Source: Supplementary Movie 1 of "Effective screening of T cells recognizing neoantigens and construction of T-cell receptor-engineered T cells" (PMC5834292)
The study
The authors prime T cells from healthy donors against mutated tumour peptides (neoantigens), sequence their T-cell receptors, and put these receptors into other donor T cells to test them.

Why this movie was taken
To watch T cells carrying a receptor raised against a mutated DPY19L4 peptide (L143F) together with TE-11 human esophageal cancer cells, which are HLA-A*24:02-positive. In Movie 1 the TE-11 cells were loaded with the mutant peptide; in Movie 2 they were not. TE-11 cells were pre-treated with IFN-γ and labelled with Calcein AM (green; retained by live cells with intact membranes). T cells were pre-treated with IL-2 and not given the dye. 20,000 targets were mixed with 400,000 T cells (1:20) in a chamber slide. Single panel: green fluorescence over a grey transmitted-light image, time-lapse on an EVOS FL Auto 2. Frame interval, duration and scale are not given.

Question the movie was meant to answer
What happens to the labelled cancer cells over time in the presence of the engineered T cells?

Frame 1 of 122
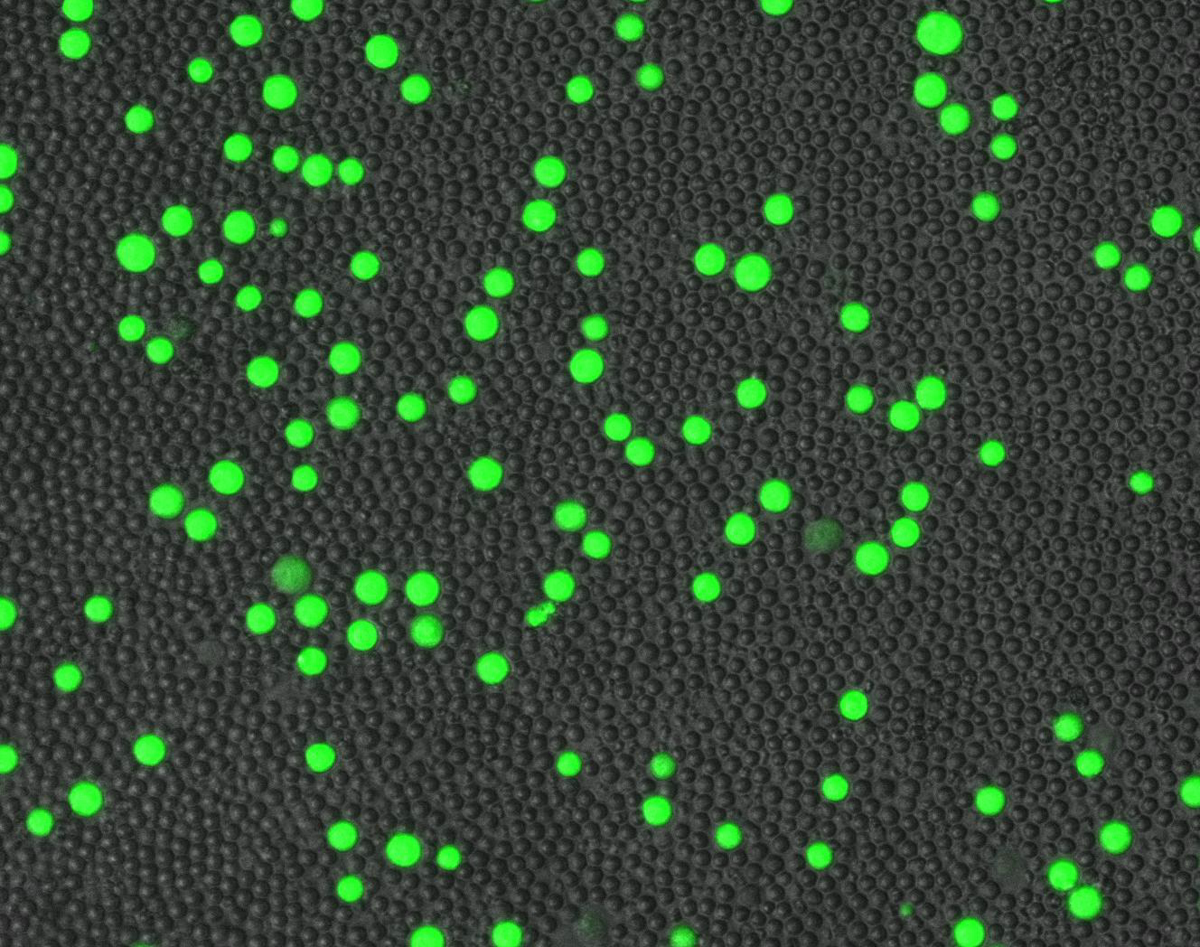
The TE-11 cancer cells sit here as live, isolated targets in a near-continuous carpet of engineered T cells, and there is no sign yet of a widespread attack. About 120 targets are evenly bright with smooth, round outlines, so their membranes are holding calcein; the roundness shows they are not spread on the glass, as expected of freshly harvested epithelial cells. The undyed T cells are smaller, round and tightly packed, without obvious clusters, so almost every target already touches several of them. Contact alone therefore should not limit killing; recognition should.

A TE-11 cell displays peptides on HLA-A*24:02, and IFN-γ generally raises that display. If the introduced receptor binds mutant DPY19L4 peptide there, the T cell should form a synapse and release perforin and granzymes, or engage death receptors. Blebbing, shrinkage and calcein loss would then report target death. Without loaded peptide, most targets should survive, unless they present enough antigen themselves; which condition this is remains uncertain.

A few targets are faint and blurred, and one is small and lobed. They are probably damaged or dying, perhaps from handling, although some faint ones may simply lie out of focus. They cannot yet be credited to the T cells.

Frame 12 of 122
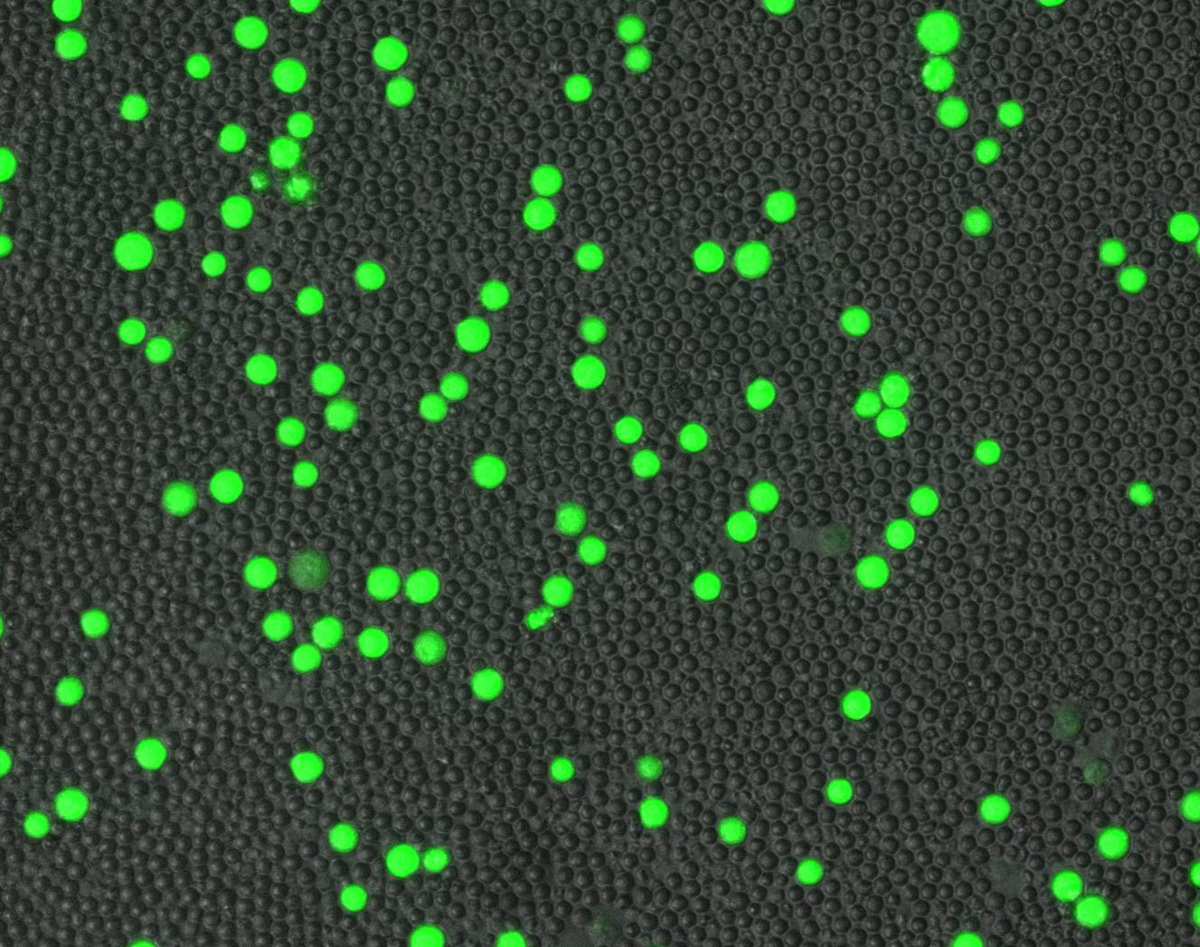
The first TE-11 cells are now losing membrane integrity, but only a few of about 120. Two neighbouring targets that began bright and round fade one after the other, the first over roughly frames 4–10 and the second over 8–12, and both end as dim ghosts. Their calcein has leaked out through a permeabilised membrane, since bleaching would dim all the targets together. The small target that was already lobed in the first frame keeps its dye and shape. Another becomes rough and star-shaped by frames 11–12 while still bright, from early apoptotic blebbing or from T cells pressing into it. Perforin and granzymes can produce leakage or blebbing, though spontaneous death after handling could too, so I can't yet credit the T cells. The paired deaths might be one T cell killing serially, or chance.

The other targets stay bright although T cells surround them, so contact alone is not lethal. Many shift and some come together in pairs or a trio, probably pushed by crawling T cells, which still form no obvious clusters. A smooth, pale patch beside one initially faint target suggests a swollen, dying cell rather than one out of focus.

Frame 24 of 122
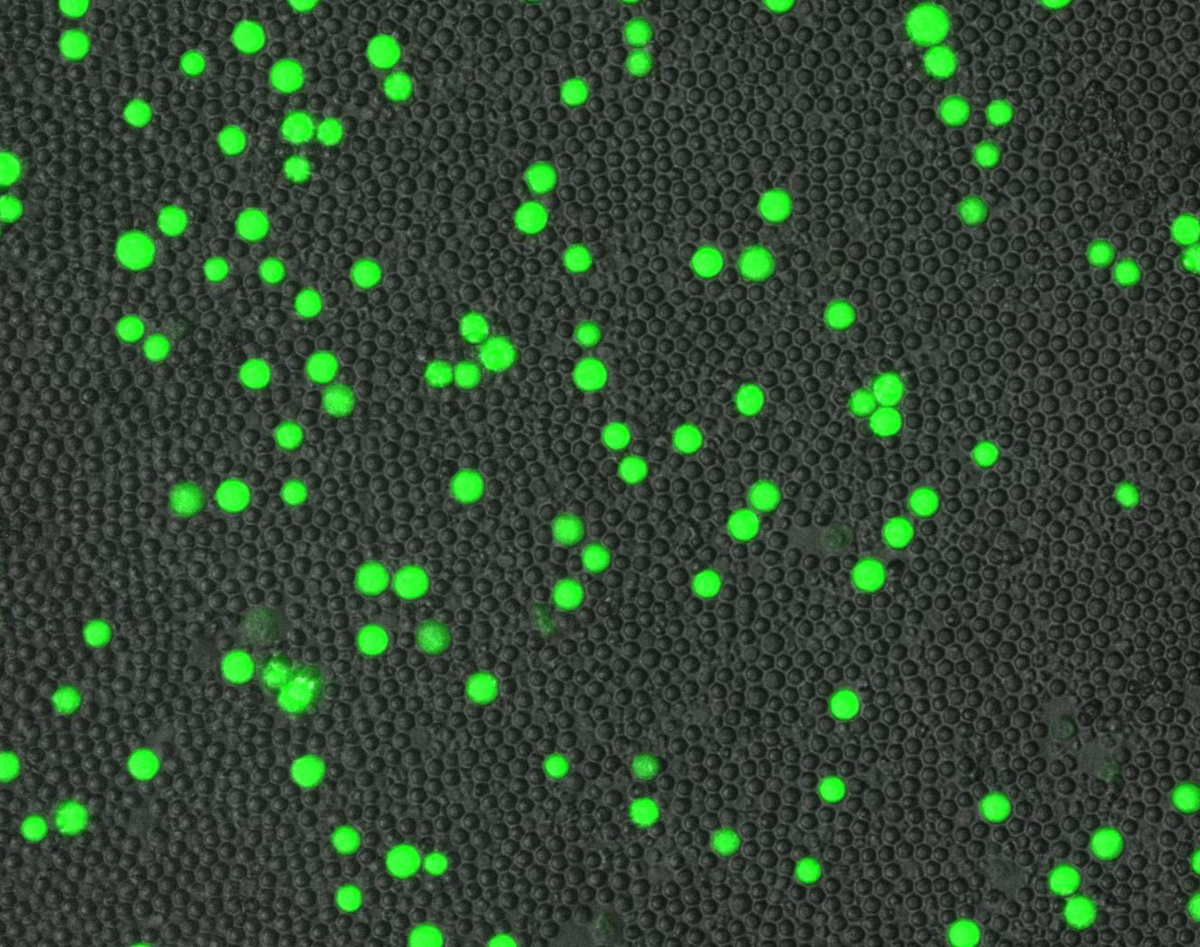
The attack is now becoming local: a few TE-11 cells are damaged where targets are drawn together, while most stay intact. In one neighbourhood several targets converge, and from about frame 16 those in the middle turn rough and lumpy, probably blebbing, yet still hold calcein. A dye-depleted ghost and a bright target beside them are carried the same way, so the targets are being moved rather than crawling. T cells probably adhere to them and pull, which fits better than the random pushing I suggested earlier. Another four gather by frame 16 and then hold together; at least one of the smaller ones is roughening.

The target lobed from the start keeps its dye until about frame 18, then loses most of it over frames 19–23. That fits apoptosis ending in secondary membrane rupture, but its lobes were there from the first frame, so the T cells may not have triggered it. A small, grainy target that drifts into another gathering group breaks into faint specks by about frame 18. The star-shaped target beside it rounds up again with its dye intact, so T cells pressing on it explain that shape better than blebbing.

Death beside gathered cells favours T-cell killing, but no synapse is resolved, and spontaneous death remains possible.

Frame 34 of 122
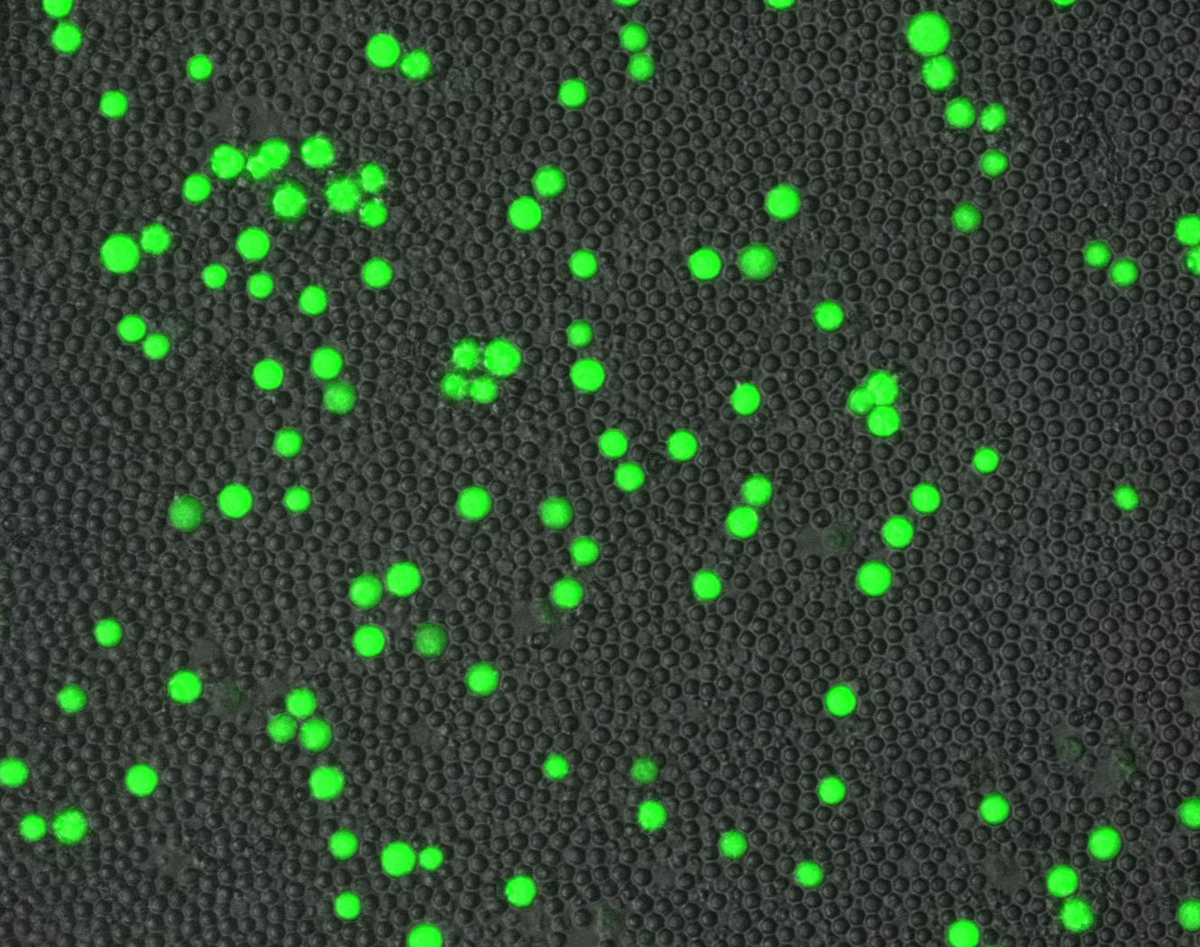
Gathering has spread faster than killing: T cells are probably pulling targets into larger clusters, yet nearly all still hold calcein. In one neighbourhood the movement is modest until about frame 29. TE-11 cells, some from outside the view, then sweep together, and by frame 34 about nine form an arc with a gap in the T-cell carpet behind them. That fits a connected, contracting T-cell aggregate better than individual targets crawling. Integrin adhesion could hold it together, since IFN-γ often raises ICAM-1 on epithelial tumour cells and activated T cells clump.

Several gathered targets, including the group of four, have scalloped outlines, but the roughness varies between frames without dye loss. The trio I called blebbing in the last note is now three smoother, bright cells, so that reading was probably wrong; undyed T cells pressing on or covering targets explain it better. Some early blebbing remains possible.

Older ghosts persist or fade further, and I see no clear new membrane rupture. Clustering suggests T-cell activation, but it does not by itself prove peptide recognition.

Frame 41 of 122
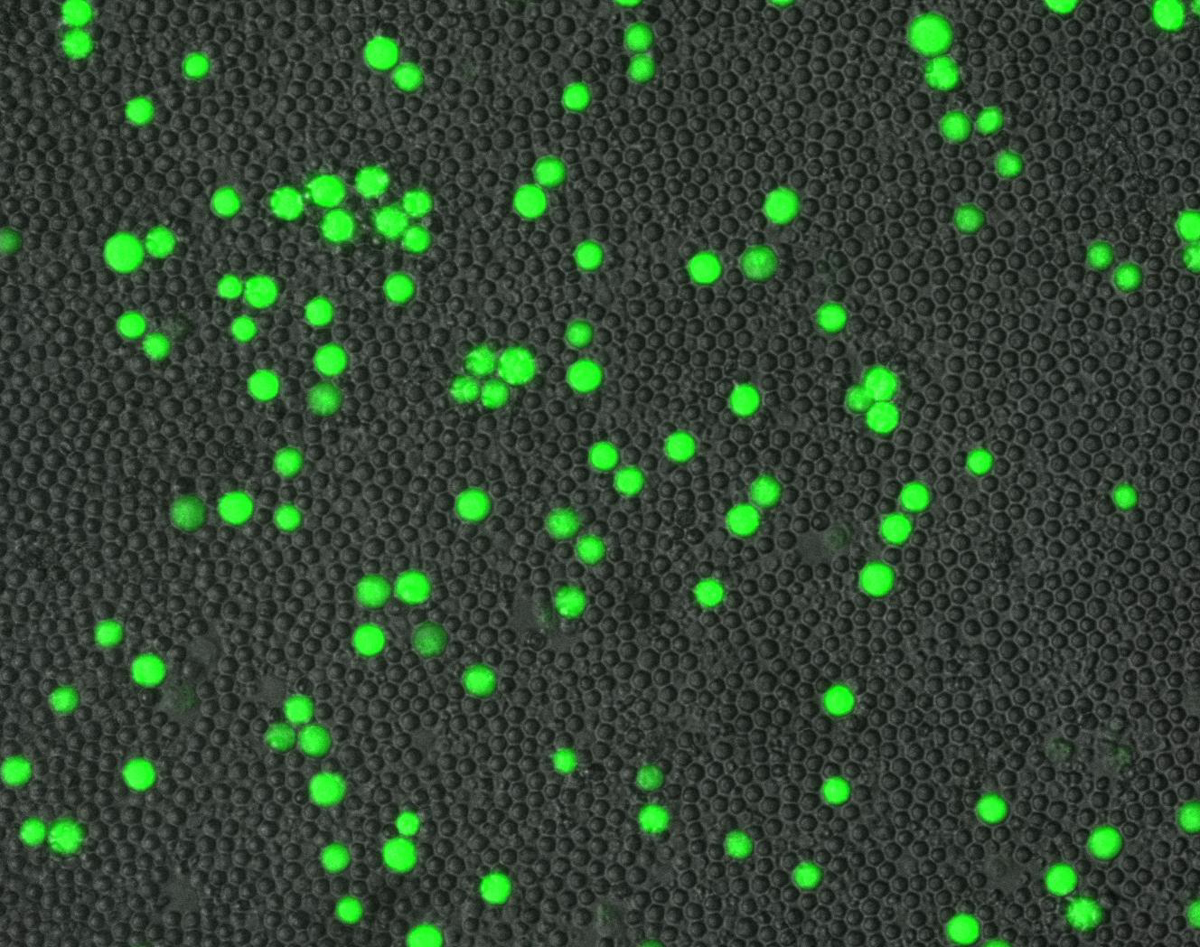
The large T-cell and TE-11 group now travels as one connected raft, while killing remains sparse. Its targets keep roughly their relative positions as they shift quickly until about frame 37, then nearly stop. The cluster does not tighten overall, so my contracting-aggregate explanation now looks weaker. Tension elsewhere in a linked T-cell sheet, or drift of the packed layer, could carry it. T cells also fill the gap left behind, showing that the carpet rearranges.

Two targets beside the raft come together, and another pair swivels around itself; an old ghost moves with its bright neighbour. These probably reflect local adhesion and pulling by T cells. One small target in the raft is no longer distinct, but its larger neighbour probably covers it, so I don't count it as lysed.

The group of four stays together and retains calcein despite scalloped outlines. Another target, next to a ghost, turns rough, from early blebbing or T cells pressing on it. I see no clear new membrane rupture, so gathering still does not guarantee prompt death.

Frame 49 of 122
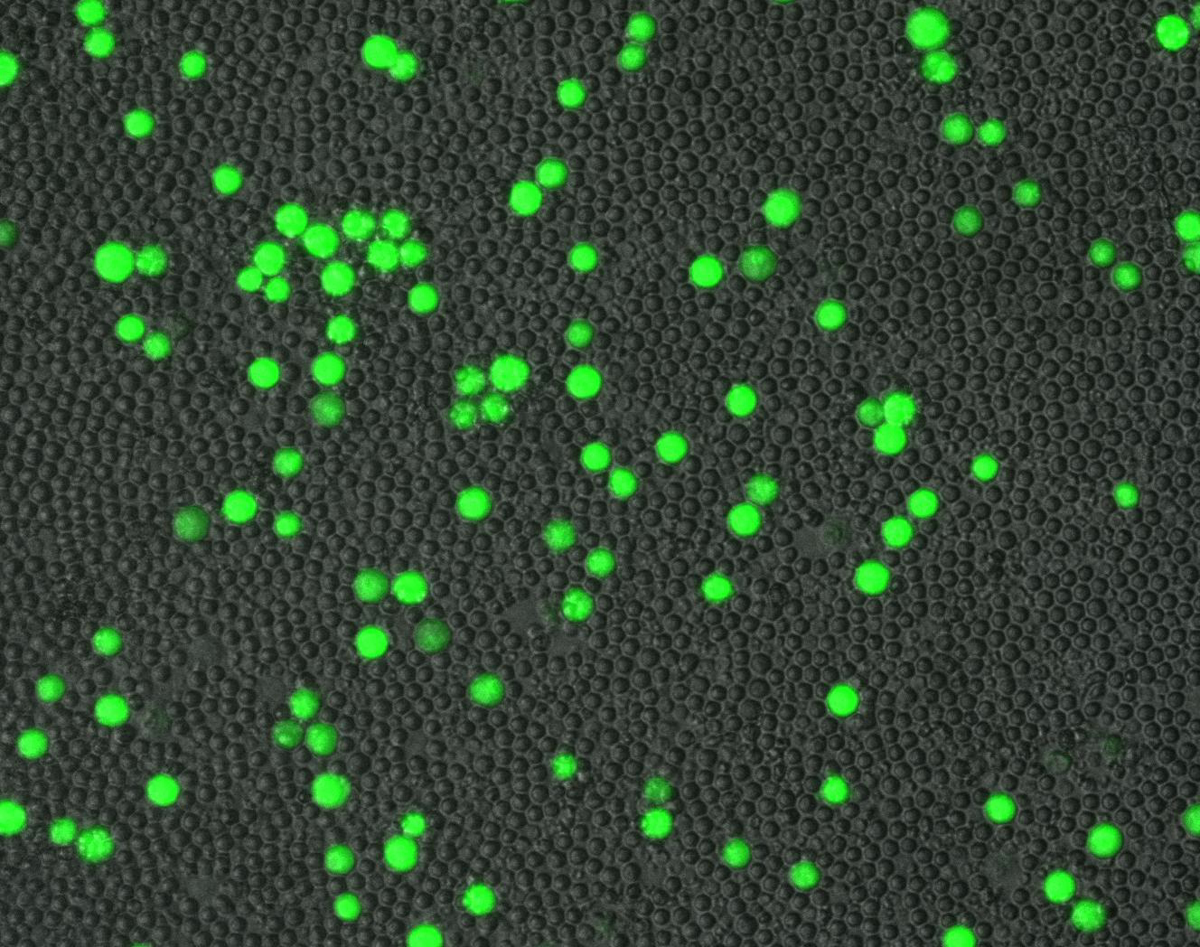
The T cells are probably drawing two groups of targets into one, though they still kill few of them. Three TE-11 cells beside the large raft first pack into a tight triangle by about frame 46, while the raft barely moves. By frame 49 the raft has bent toward the trio and the trio has moved toward it, joining roughly ten targets, while a neighbouring target moves the opposite way. Simple drift cannot do this, so local contraction by linked T cells regains support after I weakened it last time. Other targets, including a ghost, shift in differing directions elsewhere, so rearrangement of the carpet also contributes.

The merged targets stay bright. In the group of four, the largest cell becomes smoother, which favours T cells pressing on or covering it over irreversible blebbing. One small target in a separate trio looks dimmer, perhaps early leakage, covering or defocus. I see no clear new lysis; aggregation alone still does not show peptide recognition.

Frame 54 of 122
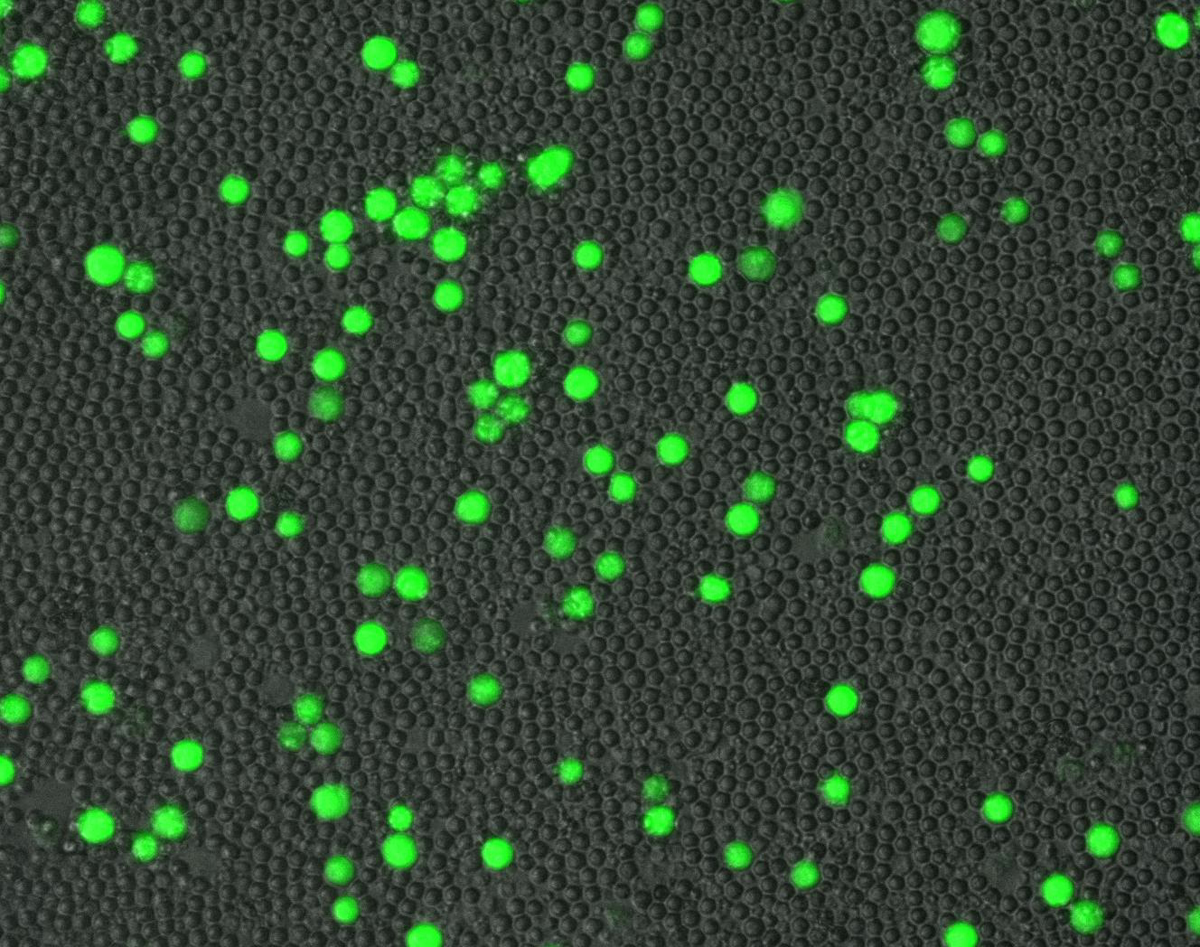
The linked T cells are probably hauling the TE-11 raft across the carpet and stretching it, while killing stays scarce. The raft's leading targets advance farther than its trailing ones, drawing the former arc into a long band. A nearby pair ahead moves the same way, its larger cell faster, until by frames 53–54 the two overlap. That probably means one has been pulled partly over the other; overlap alone is not cell fusion. Unequal movement fits tension through a compliant T-cell network better than inward contraction, so the joining I described last time was one phase of a larger flow.

Elsewhere, another set of targets travels separately along the carpet, and smooth gaps appear behind both moving groups. T cells pulling apart could open them, though a swollen, undyed dead cell is possible.

The raft's targets and the scalloped group of four keep their calcein. I see no clear new lysis, so strong T-cell-driven rearrangement still isn't evidence of peptide-specific killing.

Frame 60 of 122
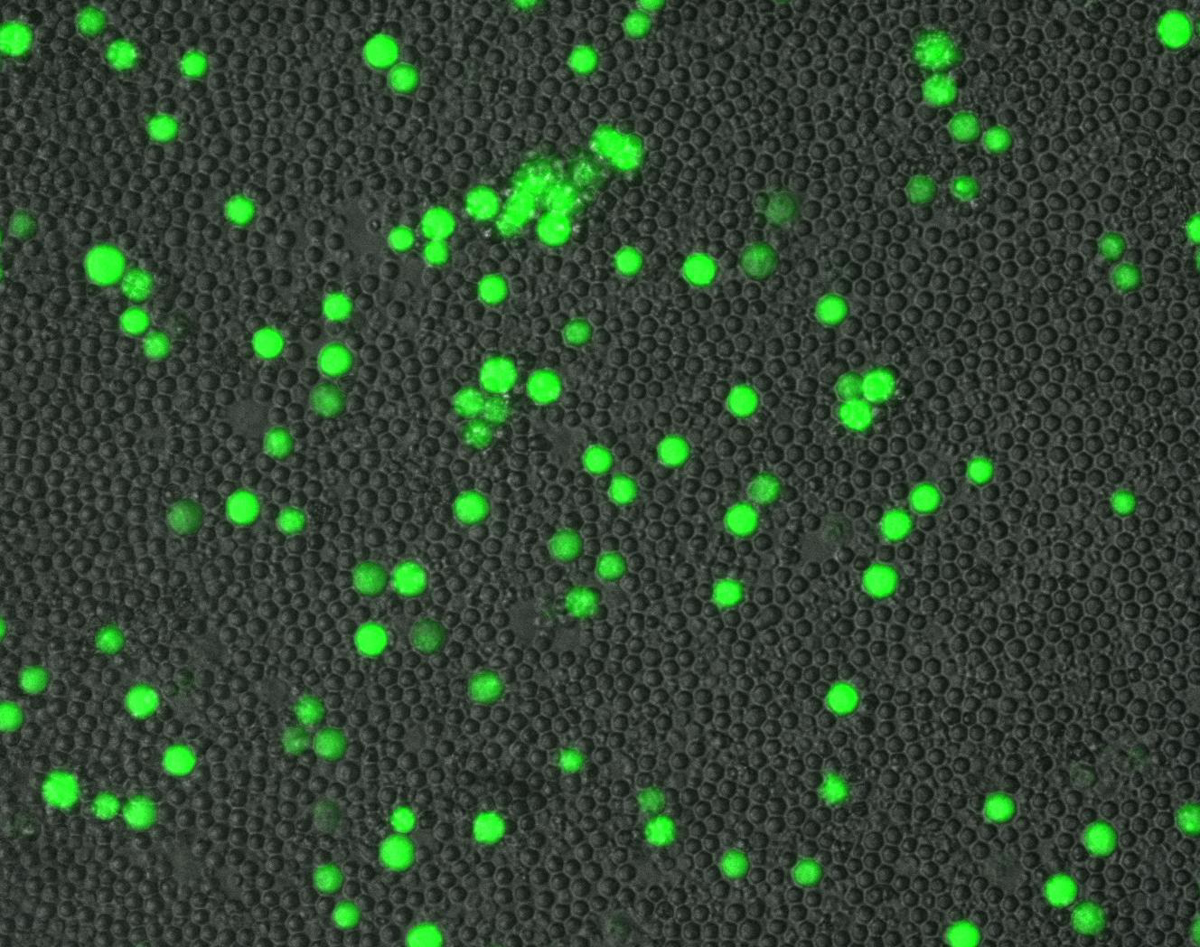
Killing has resumed alongside the gathering, as two more TE-11 cells lose membrane integrity, both outside the large raft. A large target that keeps its dye through frame 58 is a faint ghost at 59, so its membrane probably failed within about one frame. The other, already hazy at its edge, dims over frames 57–60 while its neighbours hold steady. Perforin damage or late apoptosis could explain both, but no T-cell synapse is resolved. Other targets have dimmed slowly instead: about one in seven is now clearly dim, against about one in twenty-five at frame 41, from slow leakage, calcein export or bleaching.

The raft now moves and compacts: its core targets press into a rough, overlapping mass, while trailing ones follow and leave a gap in the carpet. T-cell contraction probably adds to the flow and may lift some targets out of focus. The leading pair shows two bodies again, supporting overlap rather than fusion. Similarly, a nearby target is drawn toward the group of four.

A large target elsewhere turns lumpy from about frame 56 without losing its dye, from early blebbing or T cells pressing on it. Deaths outside the raft suggest that clustering isn't required for killing.

